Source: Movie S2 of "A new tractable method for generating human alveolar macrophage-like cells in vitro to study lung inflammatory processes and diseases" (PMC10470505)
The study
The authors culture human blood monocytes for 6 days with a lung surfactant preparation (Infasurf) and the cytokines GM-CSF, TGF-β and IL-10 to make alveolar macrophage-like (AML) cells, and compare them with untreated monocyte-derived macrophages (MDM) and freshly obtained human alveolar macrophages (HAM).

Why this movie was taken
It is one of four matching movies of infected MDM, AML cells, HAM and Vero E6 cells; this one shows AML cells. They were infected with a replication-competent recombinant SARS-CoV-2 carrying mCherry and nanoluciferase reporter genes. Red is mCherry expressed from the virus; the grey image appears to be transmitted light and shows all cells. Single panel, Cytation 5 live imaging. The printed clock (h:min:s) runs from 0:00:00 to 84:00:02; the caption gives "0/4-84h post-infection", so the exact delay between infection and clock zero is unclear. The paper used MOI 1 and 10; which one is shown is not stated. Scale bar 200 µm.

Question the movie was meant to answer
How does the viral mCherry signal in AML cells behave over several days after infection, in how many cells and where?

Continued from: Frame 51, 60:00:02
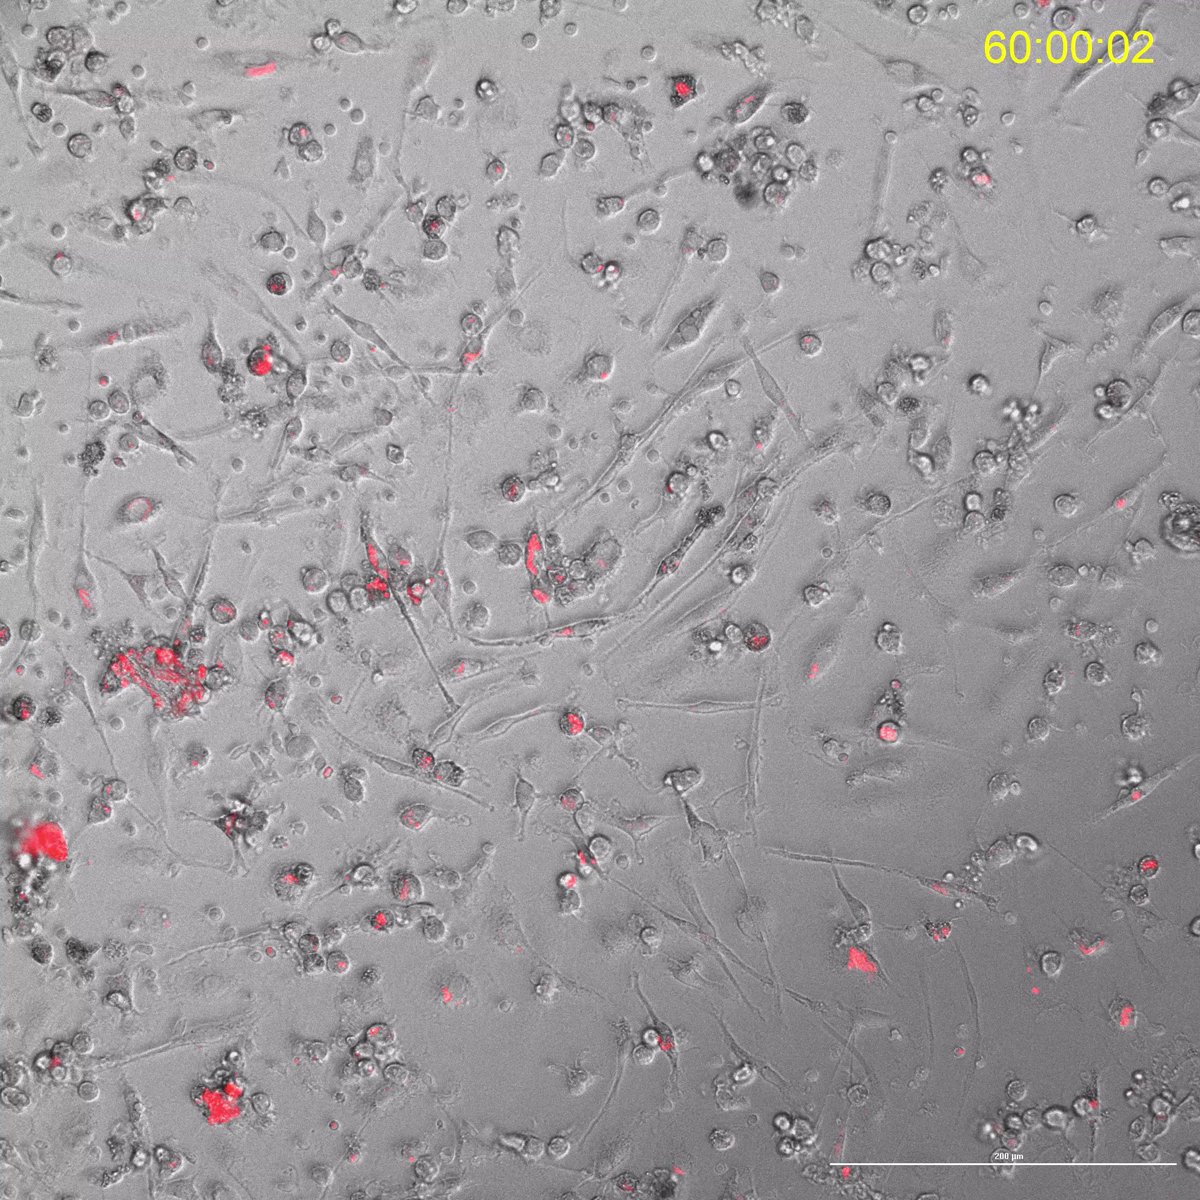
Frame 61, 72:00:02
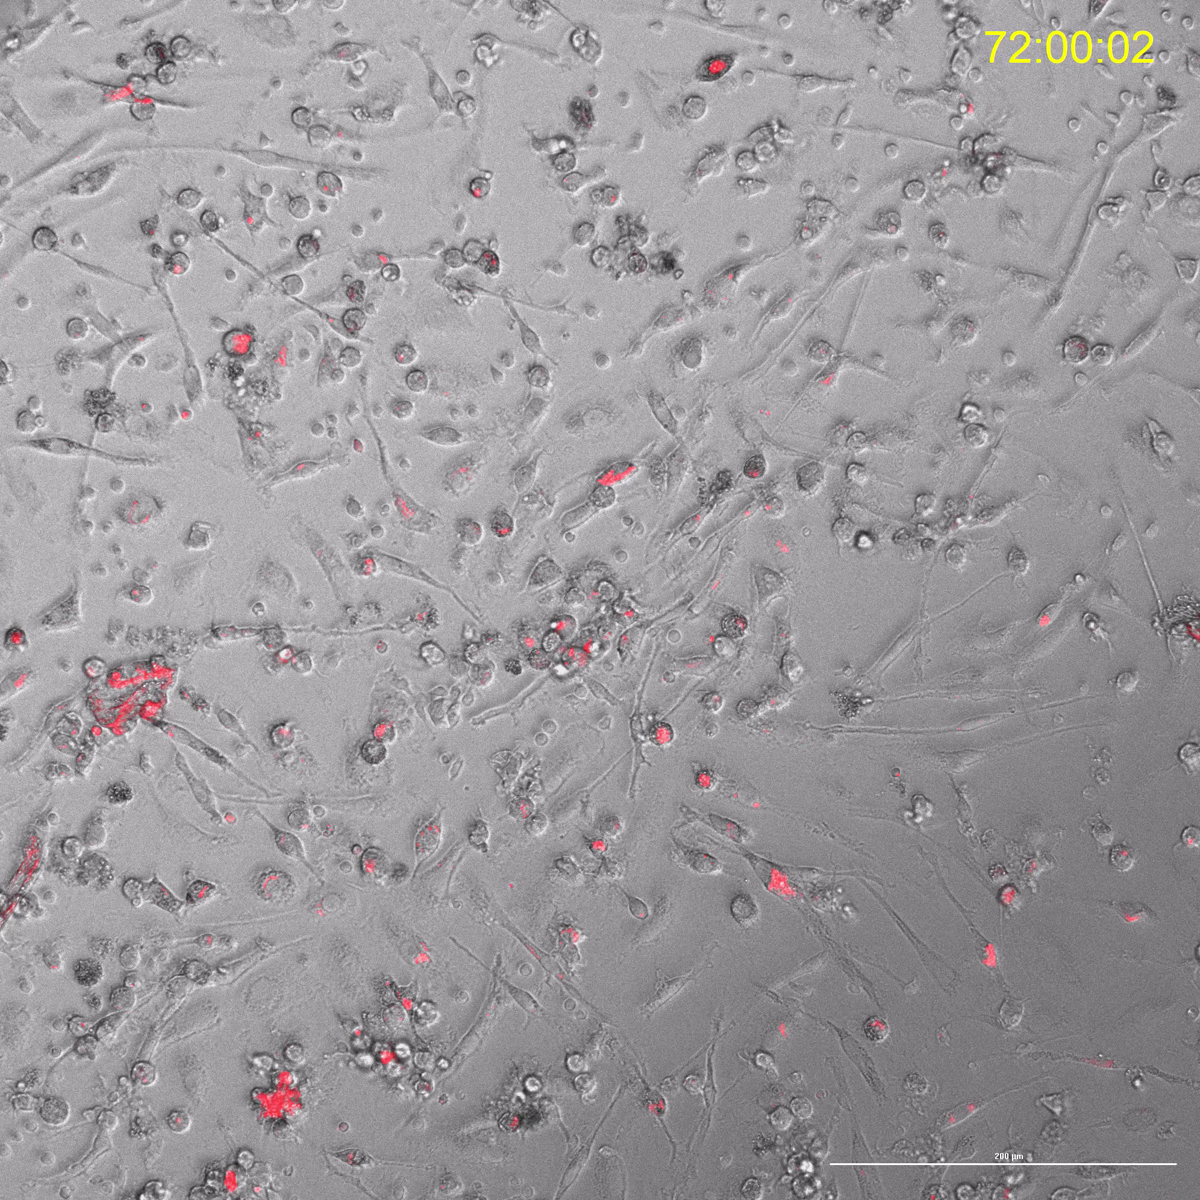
The AML cells still confine the viral reporter at 72 hours: mCherry signal sits in a similar minority of macrophages, mostly as patches and streaks. Persistence over three days need not mean continuing replication, because mCherry tolerates acid and resists lysosomal proteases, so engulfed or earlier-made protein could outlast the infection that produced it.

The largest aggregate remains strongly labelled, and several spindle-shaped macrophages now fan out from its edge with little or no signal. Despite this close contact, they have neither become brightly infected nor visibly taken up much labelled material, which weakens my suggestion that macrophages are carrying it away.

The raised clump at the left edge is gone; an elongated body with streaky signal lies there, perhaps the same material settled and spread. In the centre, granular macrophages have gathered into a cluster where a few strongly labelled cells touch many dark ones. Many others keep long processes, so widespread killing is still not evident.

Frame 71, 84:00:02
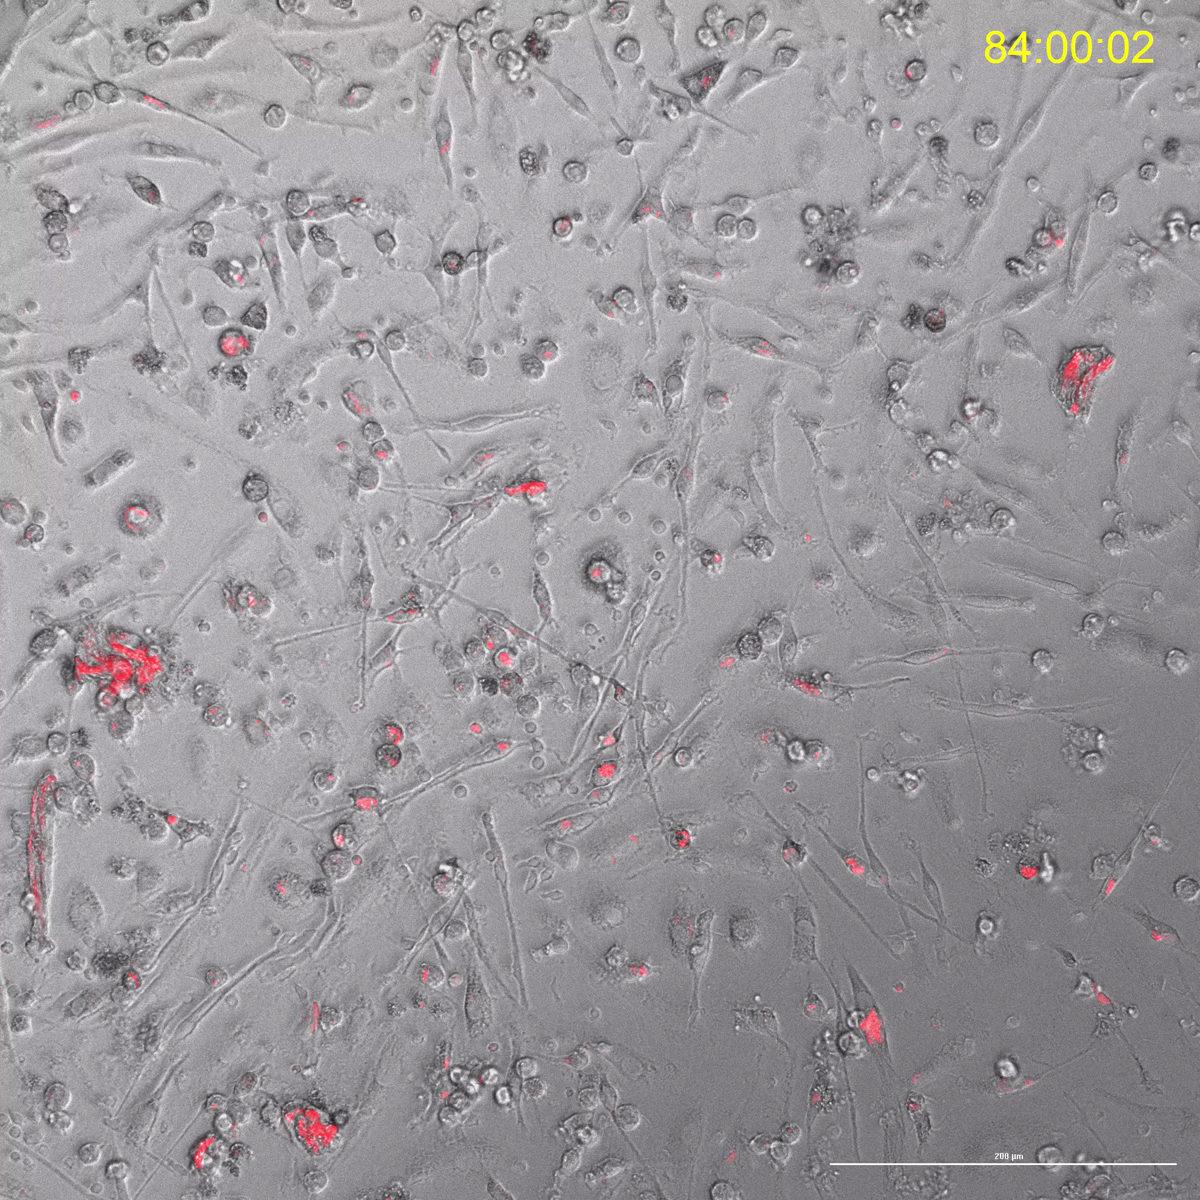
The AML cells reach 84 hours with the viral reporter still restricted to scattered macrophages. Two probably stationary cells show this retention. In a flattened macrophage, an arc of mCherry signal has become a clearer ring around a refractile core, probably a large vacuole. A rounded macrophage nearby has gone from one compact patch to several patches, while the cells beside it stay largely dark. This suggests material rearranging inside compartments rather than free mCherry filling the cytosol.

A new bright clump lies in the right half with no halo of positive cells; the labelled clump from the right edge may have moved there. The streaky body at the left edge has lengthened, its signal still in thin strands. The central cluster has loosened, and many macrophages remain elongated, so widespread killing is still not evident.

Over the movie, AML cells show neither spreading infection nor full clearance: labelled patches outside the big clumps fall by about a quarter between 12 and 84 hours, whereas the matching Vero movie is filled with mCherry by 48 hours. Blocked or very limited replication with long-lived stored signal fits best, but low-level expression, early entry and autofluorescence cannot be excluded without uninfected cells or viral RNA and titre measurements.

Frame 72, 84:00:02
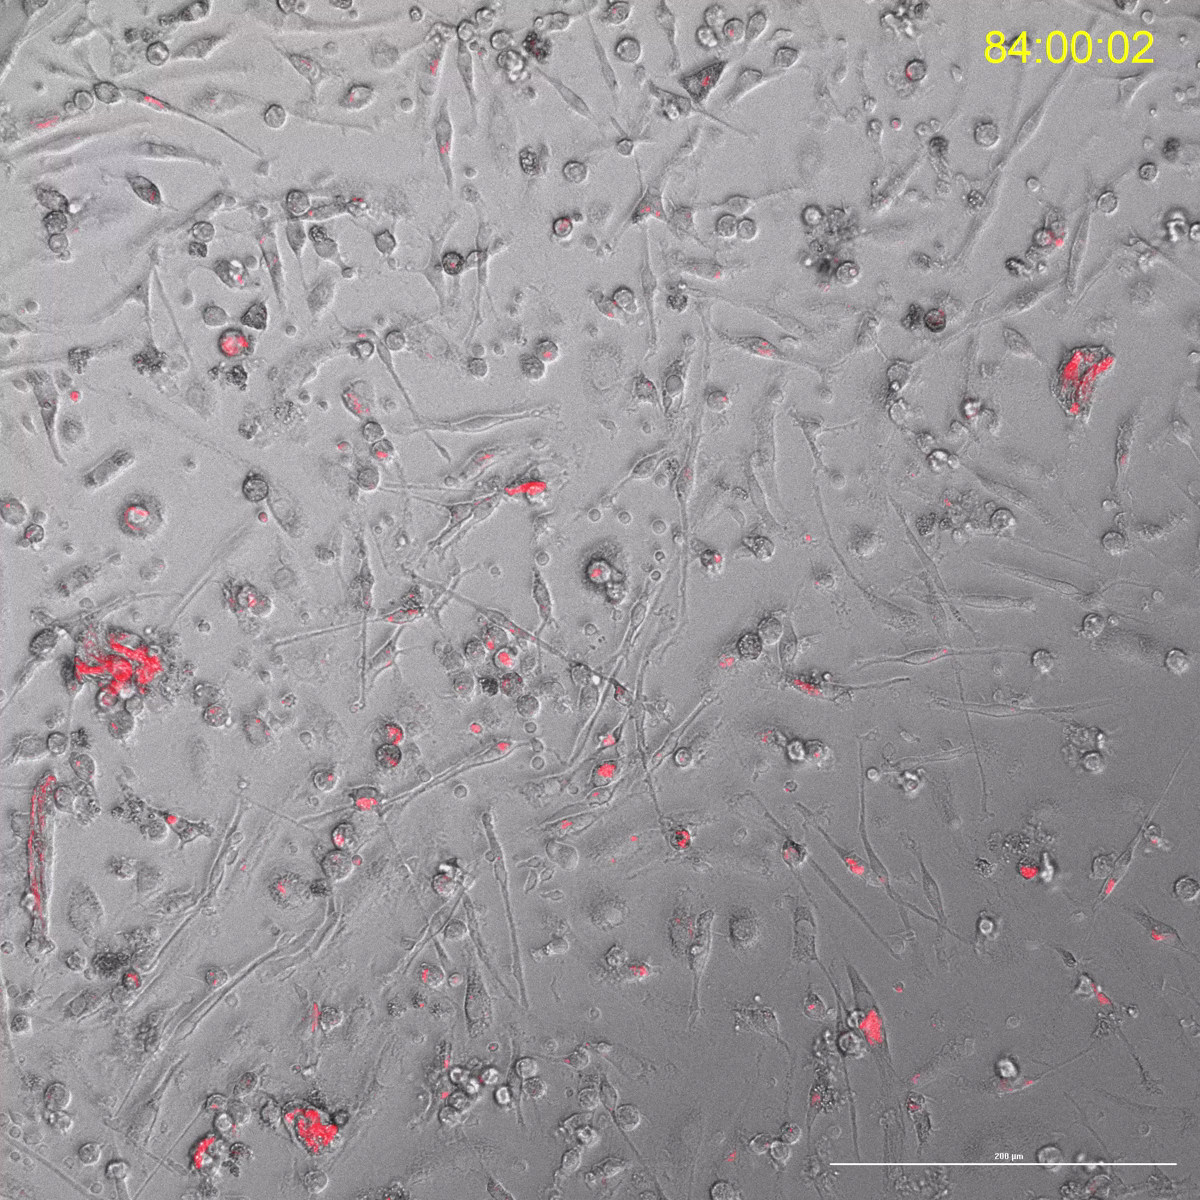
The AML cells did nothing new here: the clock still reads 84:00:02, and every macrophage, process and mCherry patch is where it was, so this is the final time point held or repeated. No biological time has passed, and the match cannot count as further evidence that the viral signal is stable or that the cells have stopped moving.

The reading from the earlier frames therefore stands. The mCherry signal stays confined to a minority of macrophages and a few bright aggregates, which fits blocked or very limited replication with long-lived stored signal, without proving it.

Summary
AML cells are monocyte-derived macrophages directed toward the lung air-space state, built to engulf and digest material. SARS-CoV-2 makes mCherry only if its genome is released and translated inside a cell, but a macrophage can also swallow mCherry made elsewhere.

At 0 h, signal already marked a substantial minority of mostly granular cells, as compact patches, plus a few very bright clumps. It never spread. Labelled patches outside the big clumps fell slowly, by about a quarter between 12 and 84 h. At 36 h strongly labelled cells became fewer on one side of the field and barely recovered later. From 60 to 84 h, patches, streaks and rings persisted in scattered cells, and bright clumps changed shape or position without lighting up a ring of neighbours.

Meanwhile the macrophages became increasingly spindle-shaped, many with long processes by 24–48 h and parallel arrays by 60 h. They stayed attached and reorganised through 84 h, without widespread killing.

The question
The movie answers this partly. It shows clearly where the signal is and that it does not spread: mCherry stays in scattered cells and a few bright aggregates, with slow decline but no complete loss. I counted labelled patches, not all cells, so the positive fraction is uncertain, and movement or focus may contribute to the decline. The matching Vero movie shows what spread looks like: mCherry fills whole cells, covers about a fifth of the field at 24 h and all of it by 48 h. By the same measure HAM keep a steady number of patches from 12 to 84 h, and MDM show very few. AML cells therefore resemble HAM more than MDM in how much signal they hold.

It does not show whether AML cells support replication. Signal was present at clock zero, and no uninfected cells are shown, so early expression, engulfed mCherry and autofluorescence remain possible. Limited or blocked replication with long-lived signal fits best. In other macrophages, entry through CD169 gave viral RNA but minimal viral protein and no infectious virus (PMC9632919), and mCherry stays fluorescent in lysosomes (PMC3931630). Viral RNA and titre would test this.

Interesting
1. One cell probably keeps a ring of signal around a smooth or refractile core from 12 to 84 h, faint at first and clearest at the end. mCherry may be held around a large vacuole or the nucleus, or in cytoplasm squeezed around it. The ring is clear; its identity is uncertain. Confocal imaging with LAMP1, lipid dye and antibodies to viral N protein and double-stranded RNA, alongside uninfected cells, would test this.

2. Macrophages elongate and align (24–84 h), while the small, smooth cells abundant at 0 h become less prominent. The elongation is very clear; the small cells' loss is less so. The MDM movie shows similar elongation and alignment, and HAM stay mostly round, so this probably belongs to the monocyte-derived cultures rather than to the AML state. The small cells may have spread, died or been engulfed. Uninfected AML and MDM cultures, tracked with lineage and death markers, would separate these.

3. The brightest signal sits in aggregates, one probably persisting from 0 to 84 h, with mostly dark macrophages against it. These may be debris-laden cell clusters that resist clearance. Confidence is moderate, because identity is inferred between frames. Denser time-lapse, viability dye and UV-inactivated virus would test this.

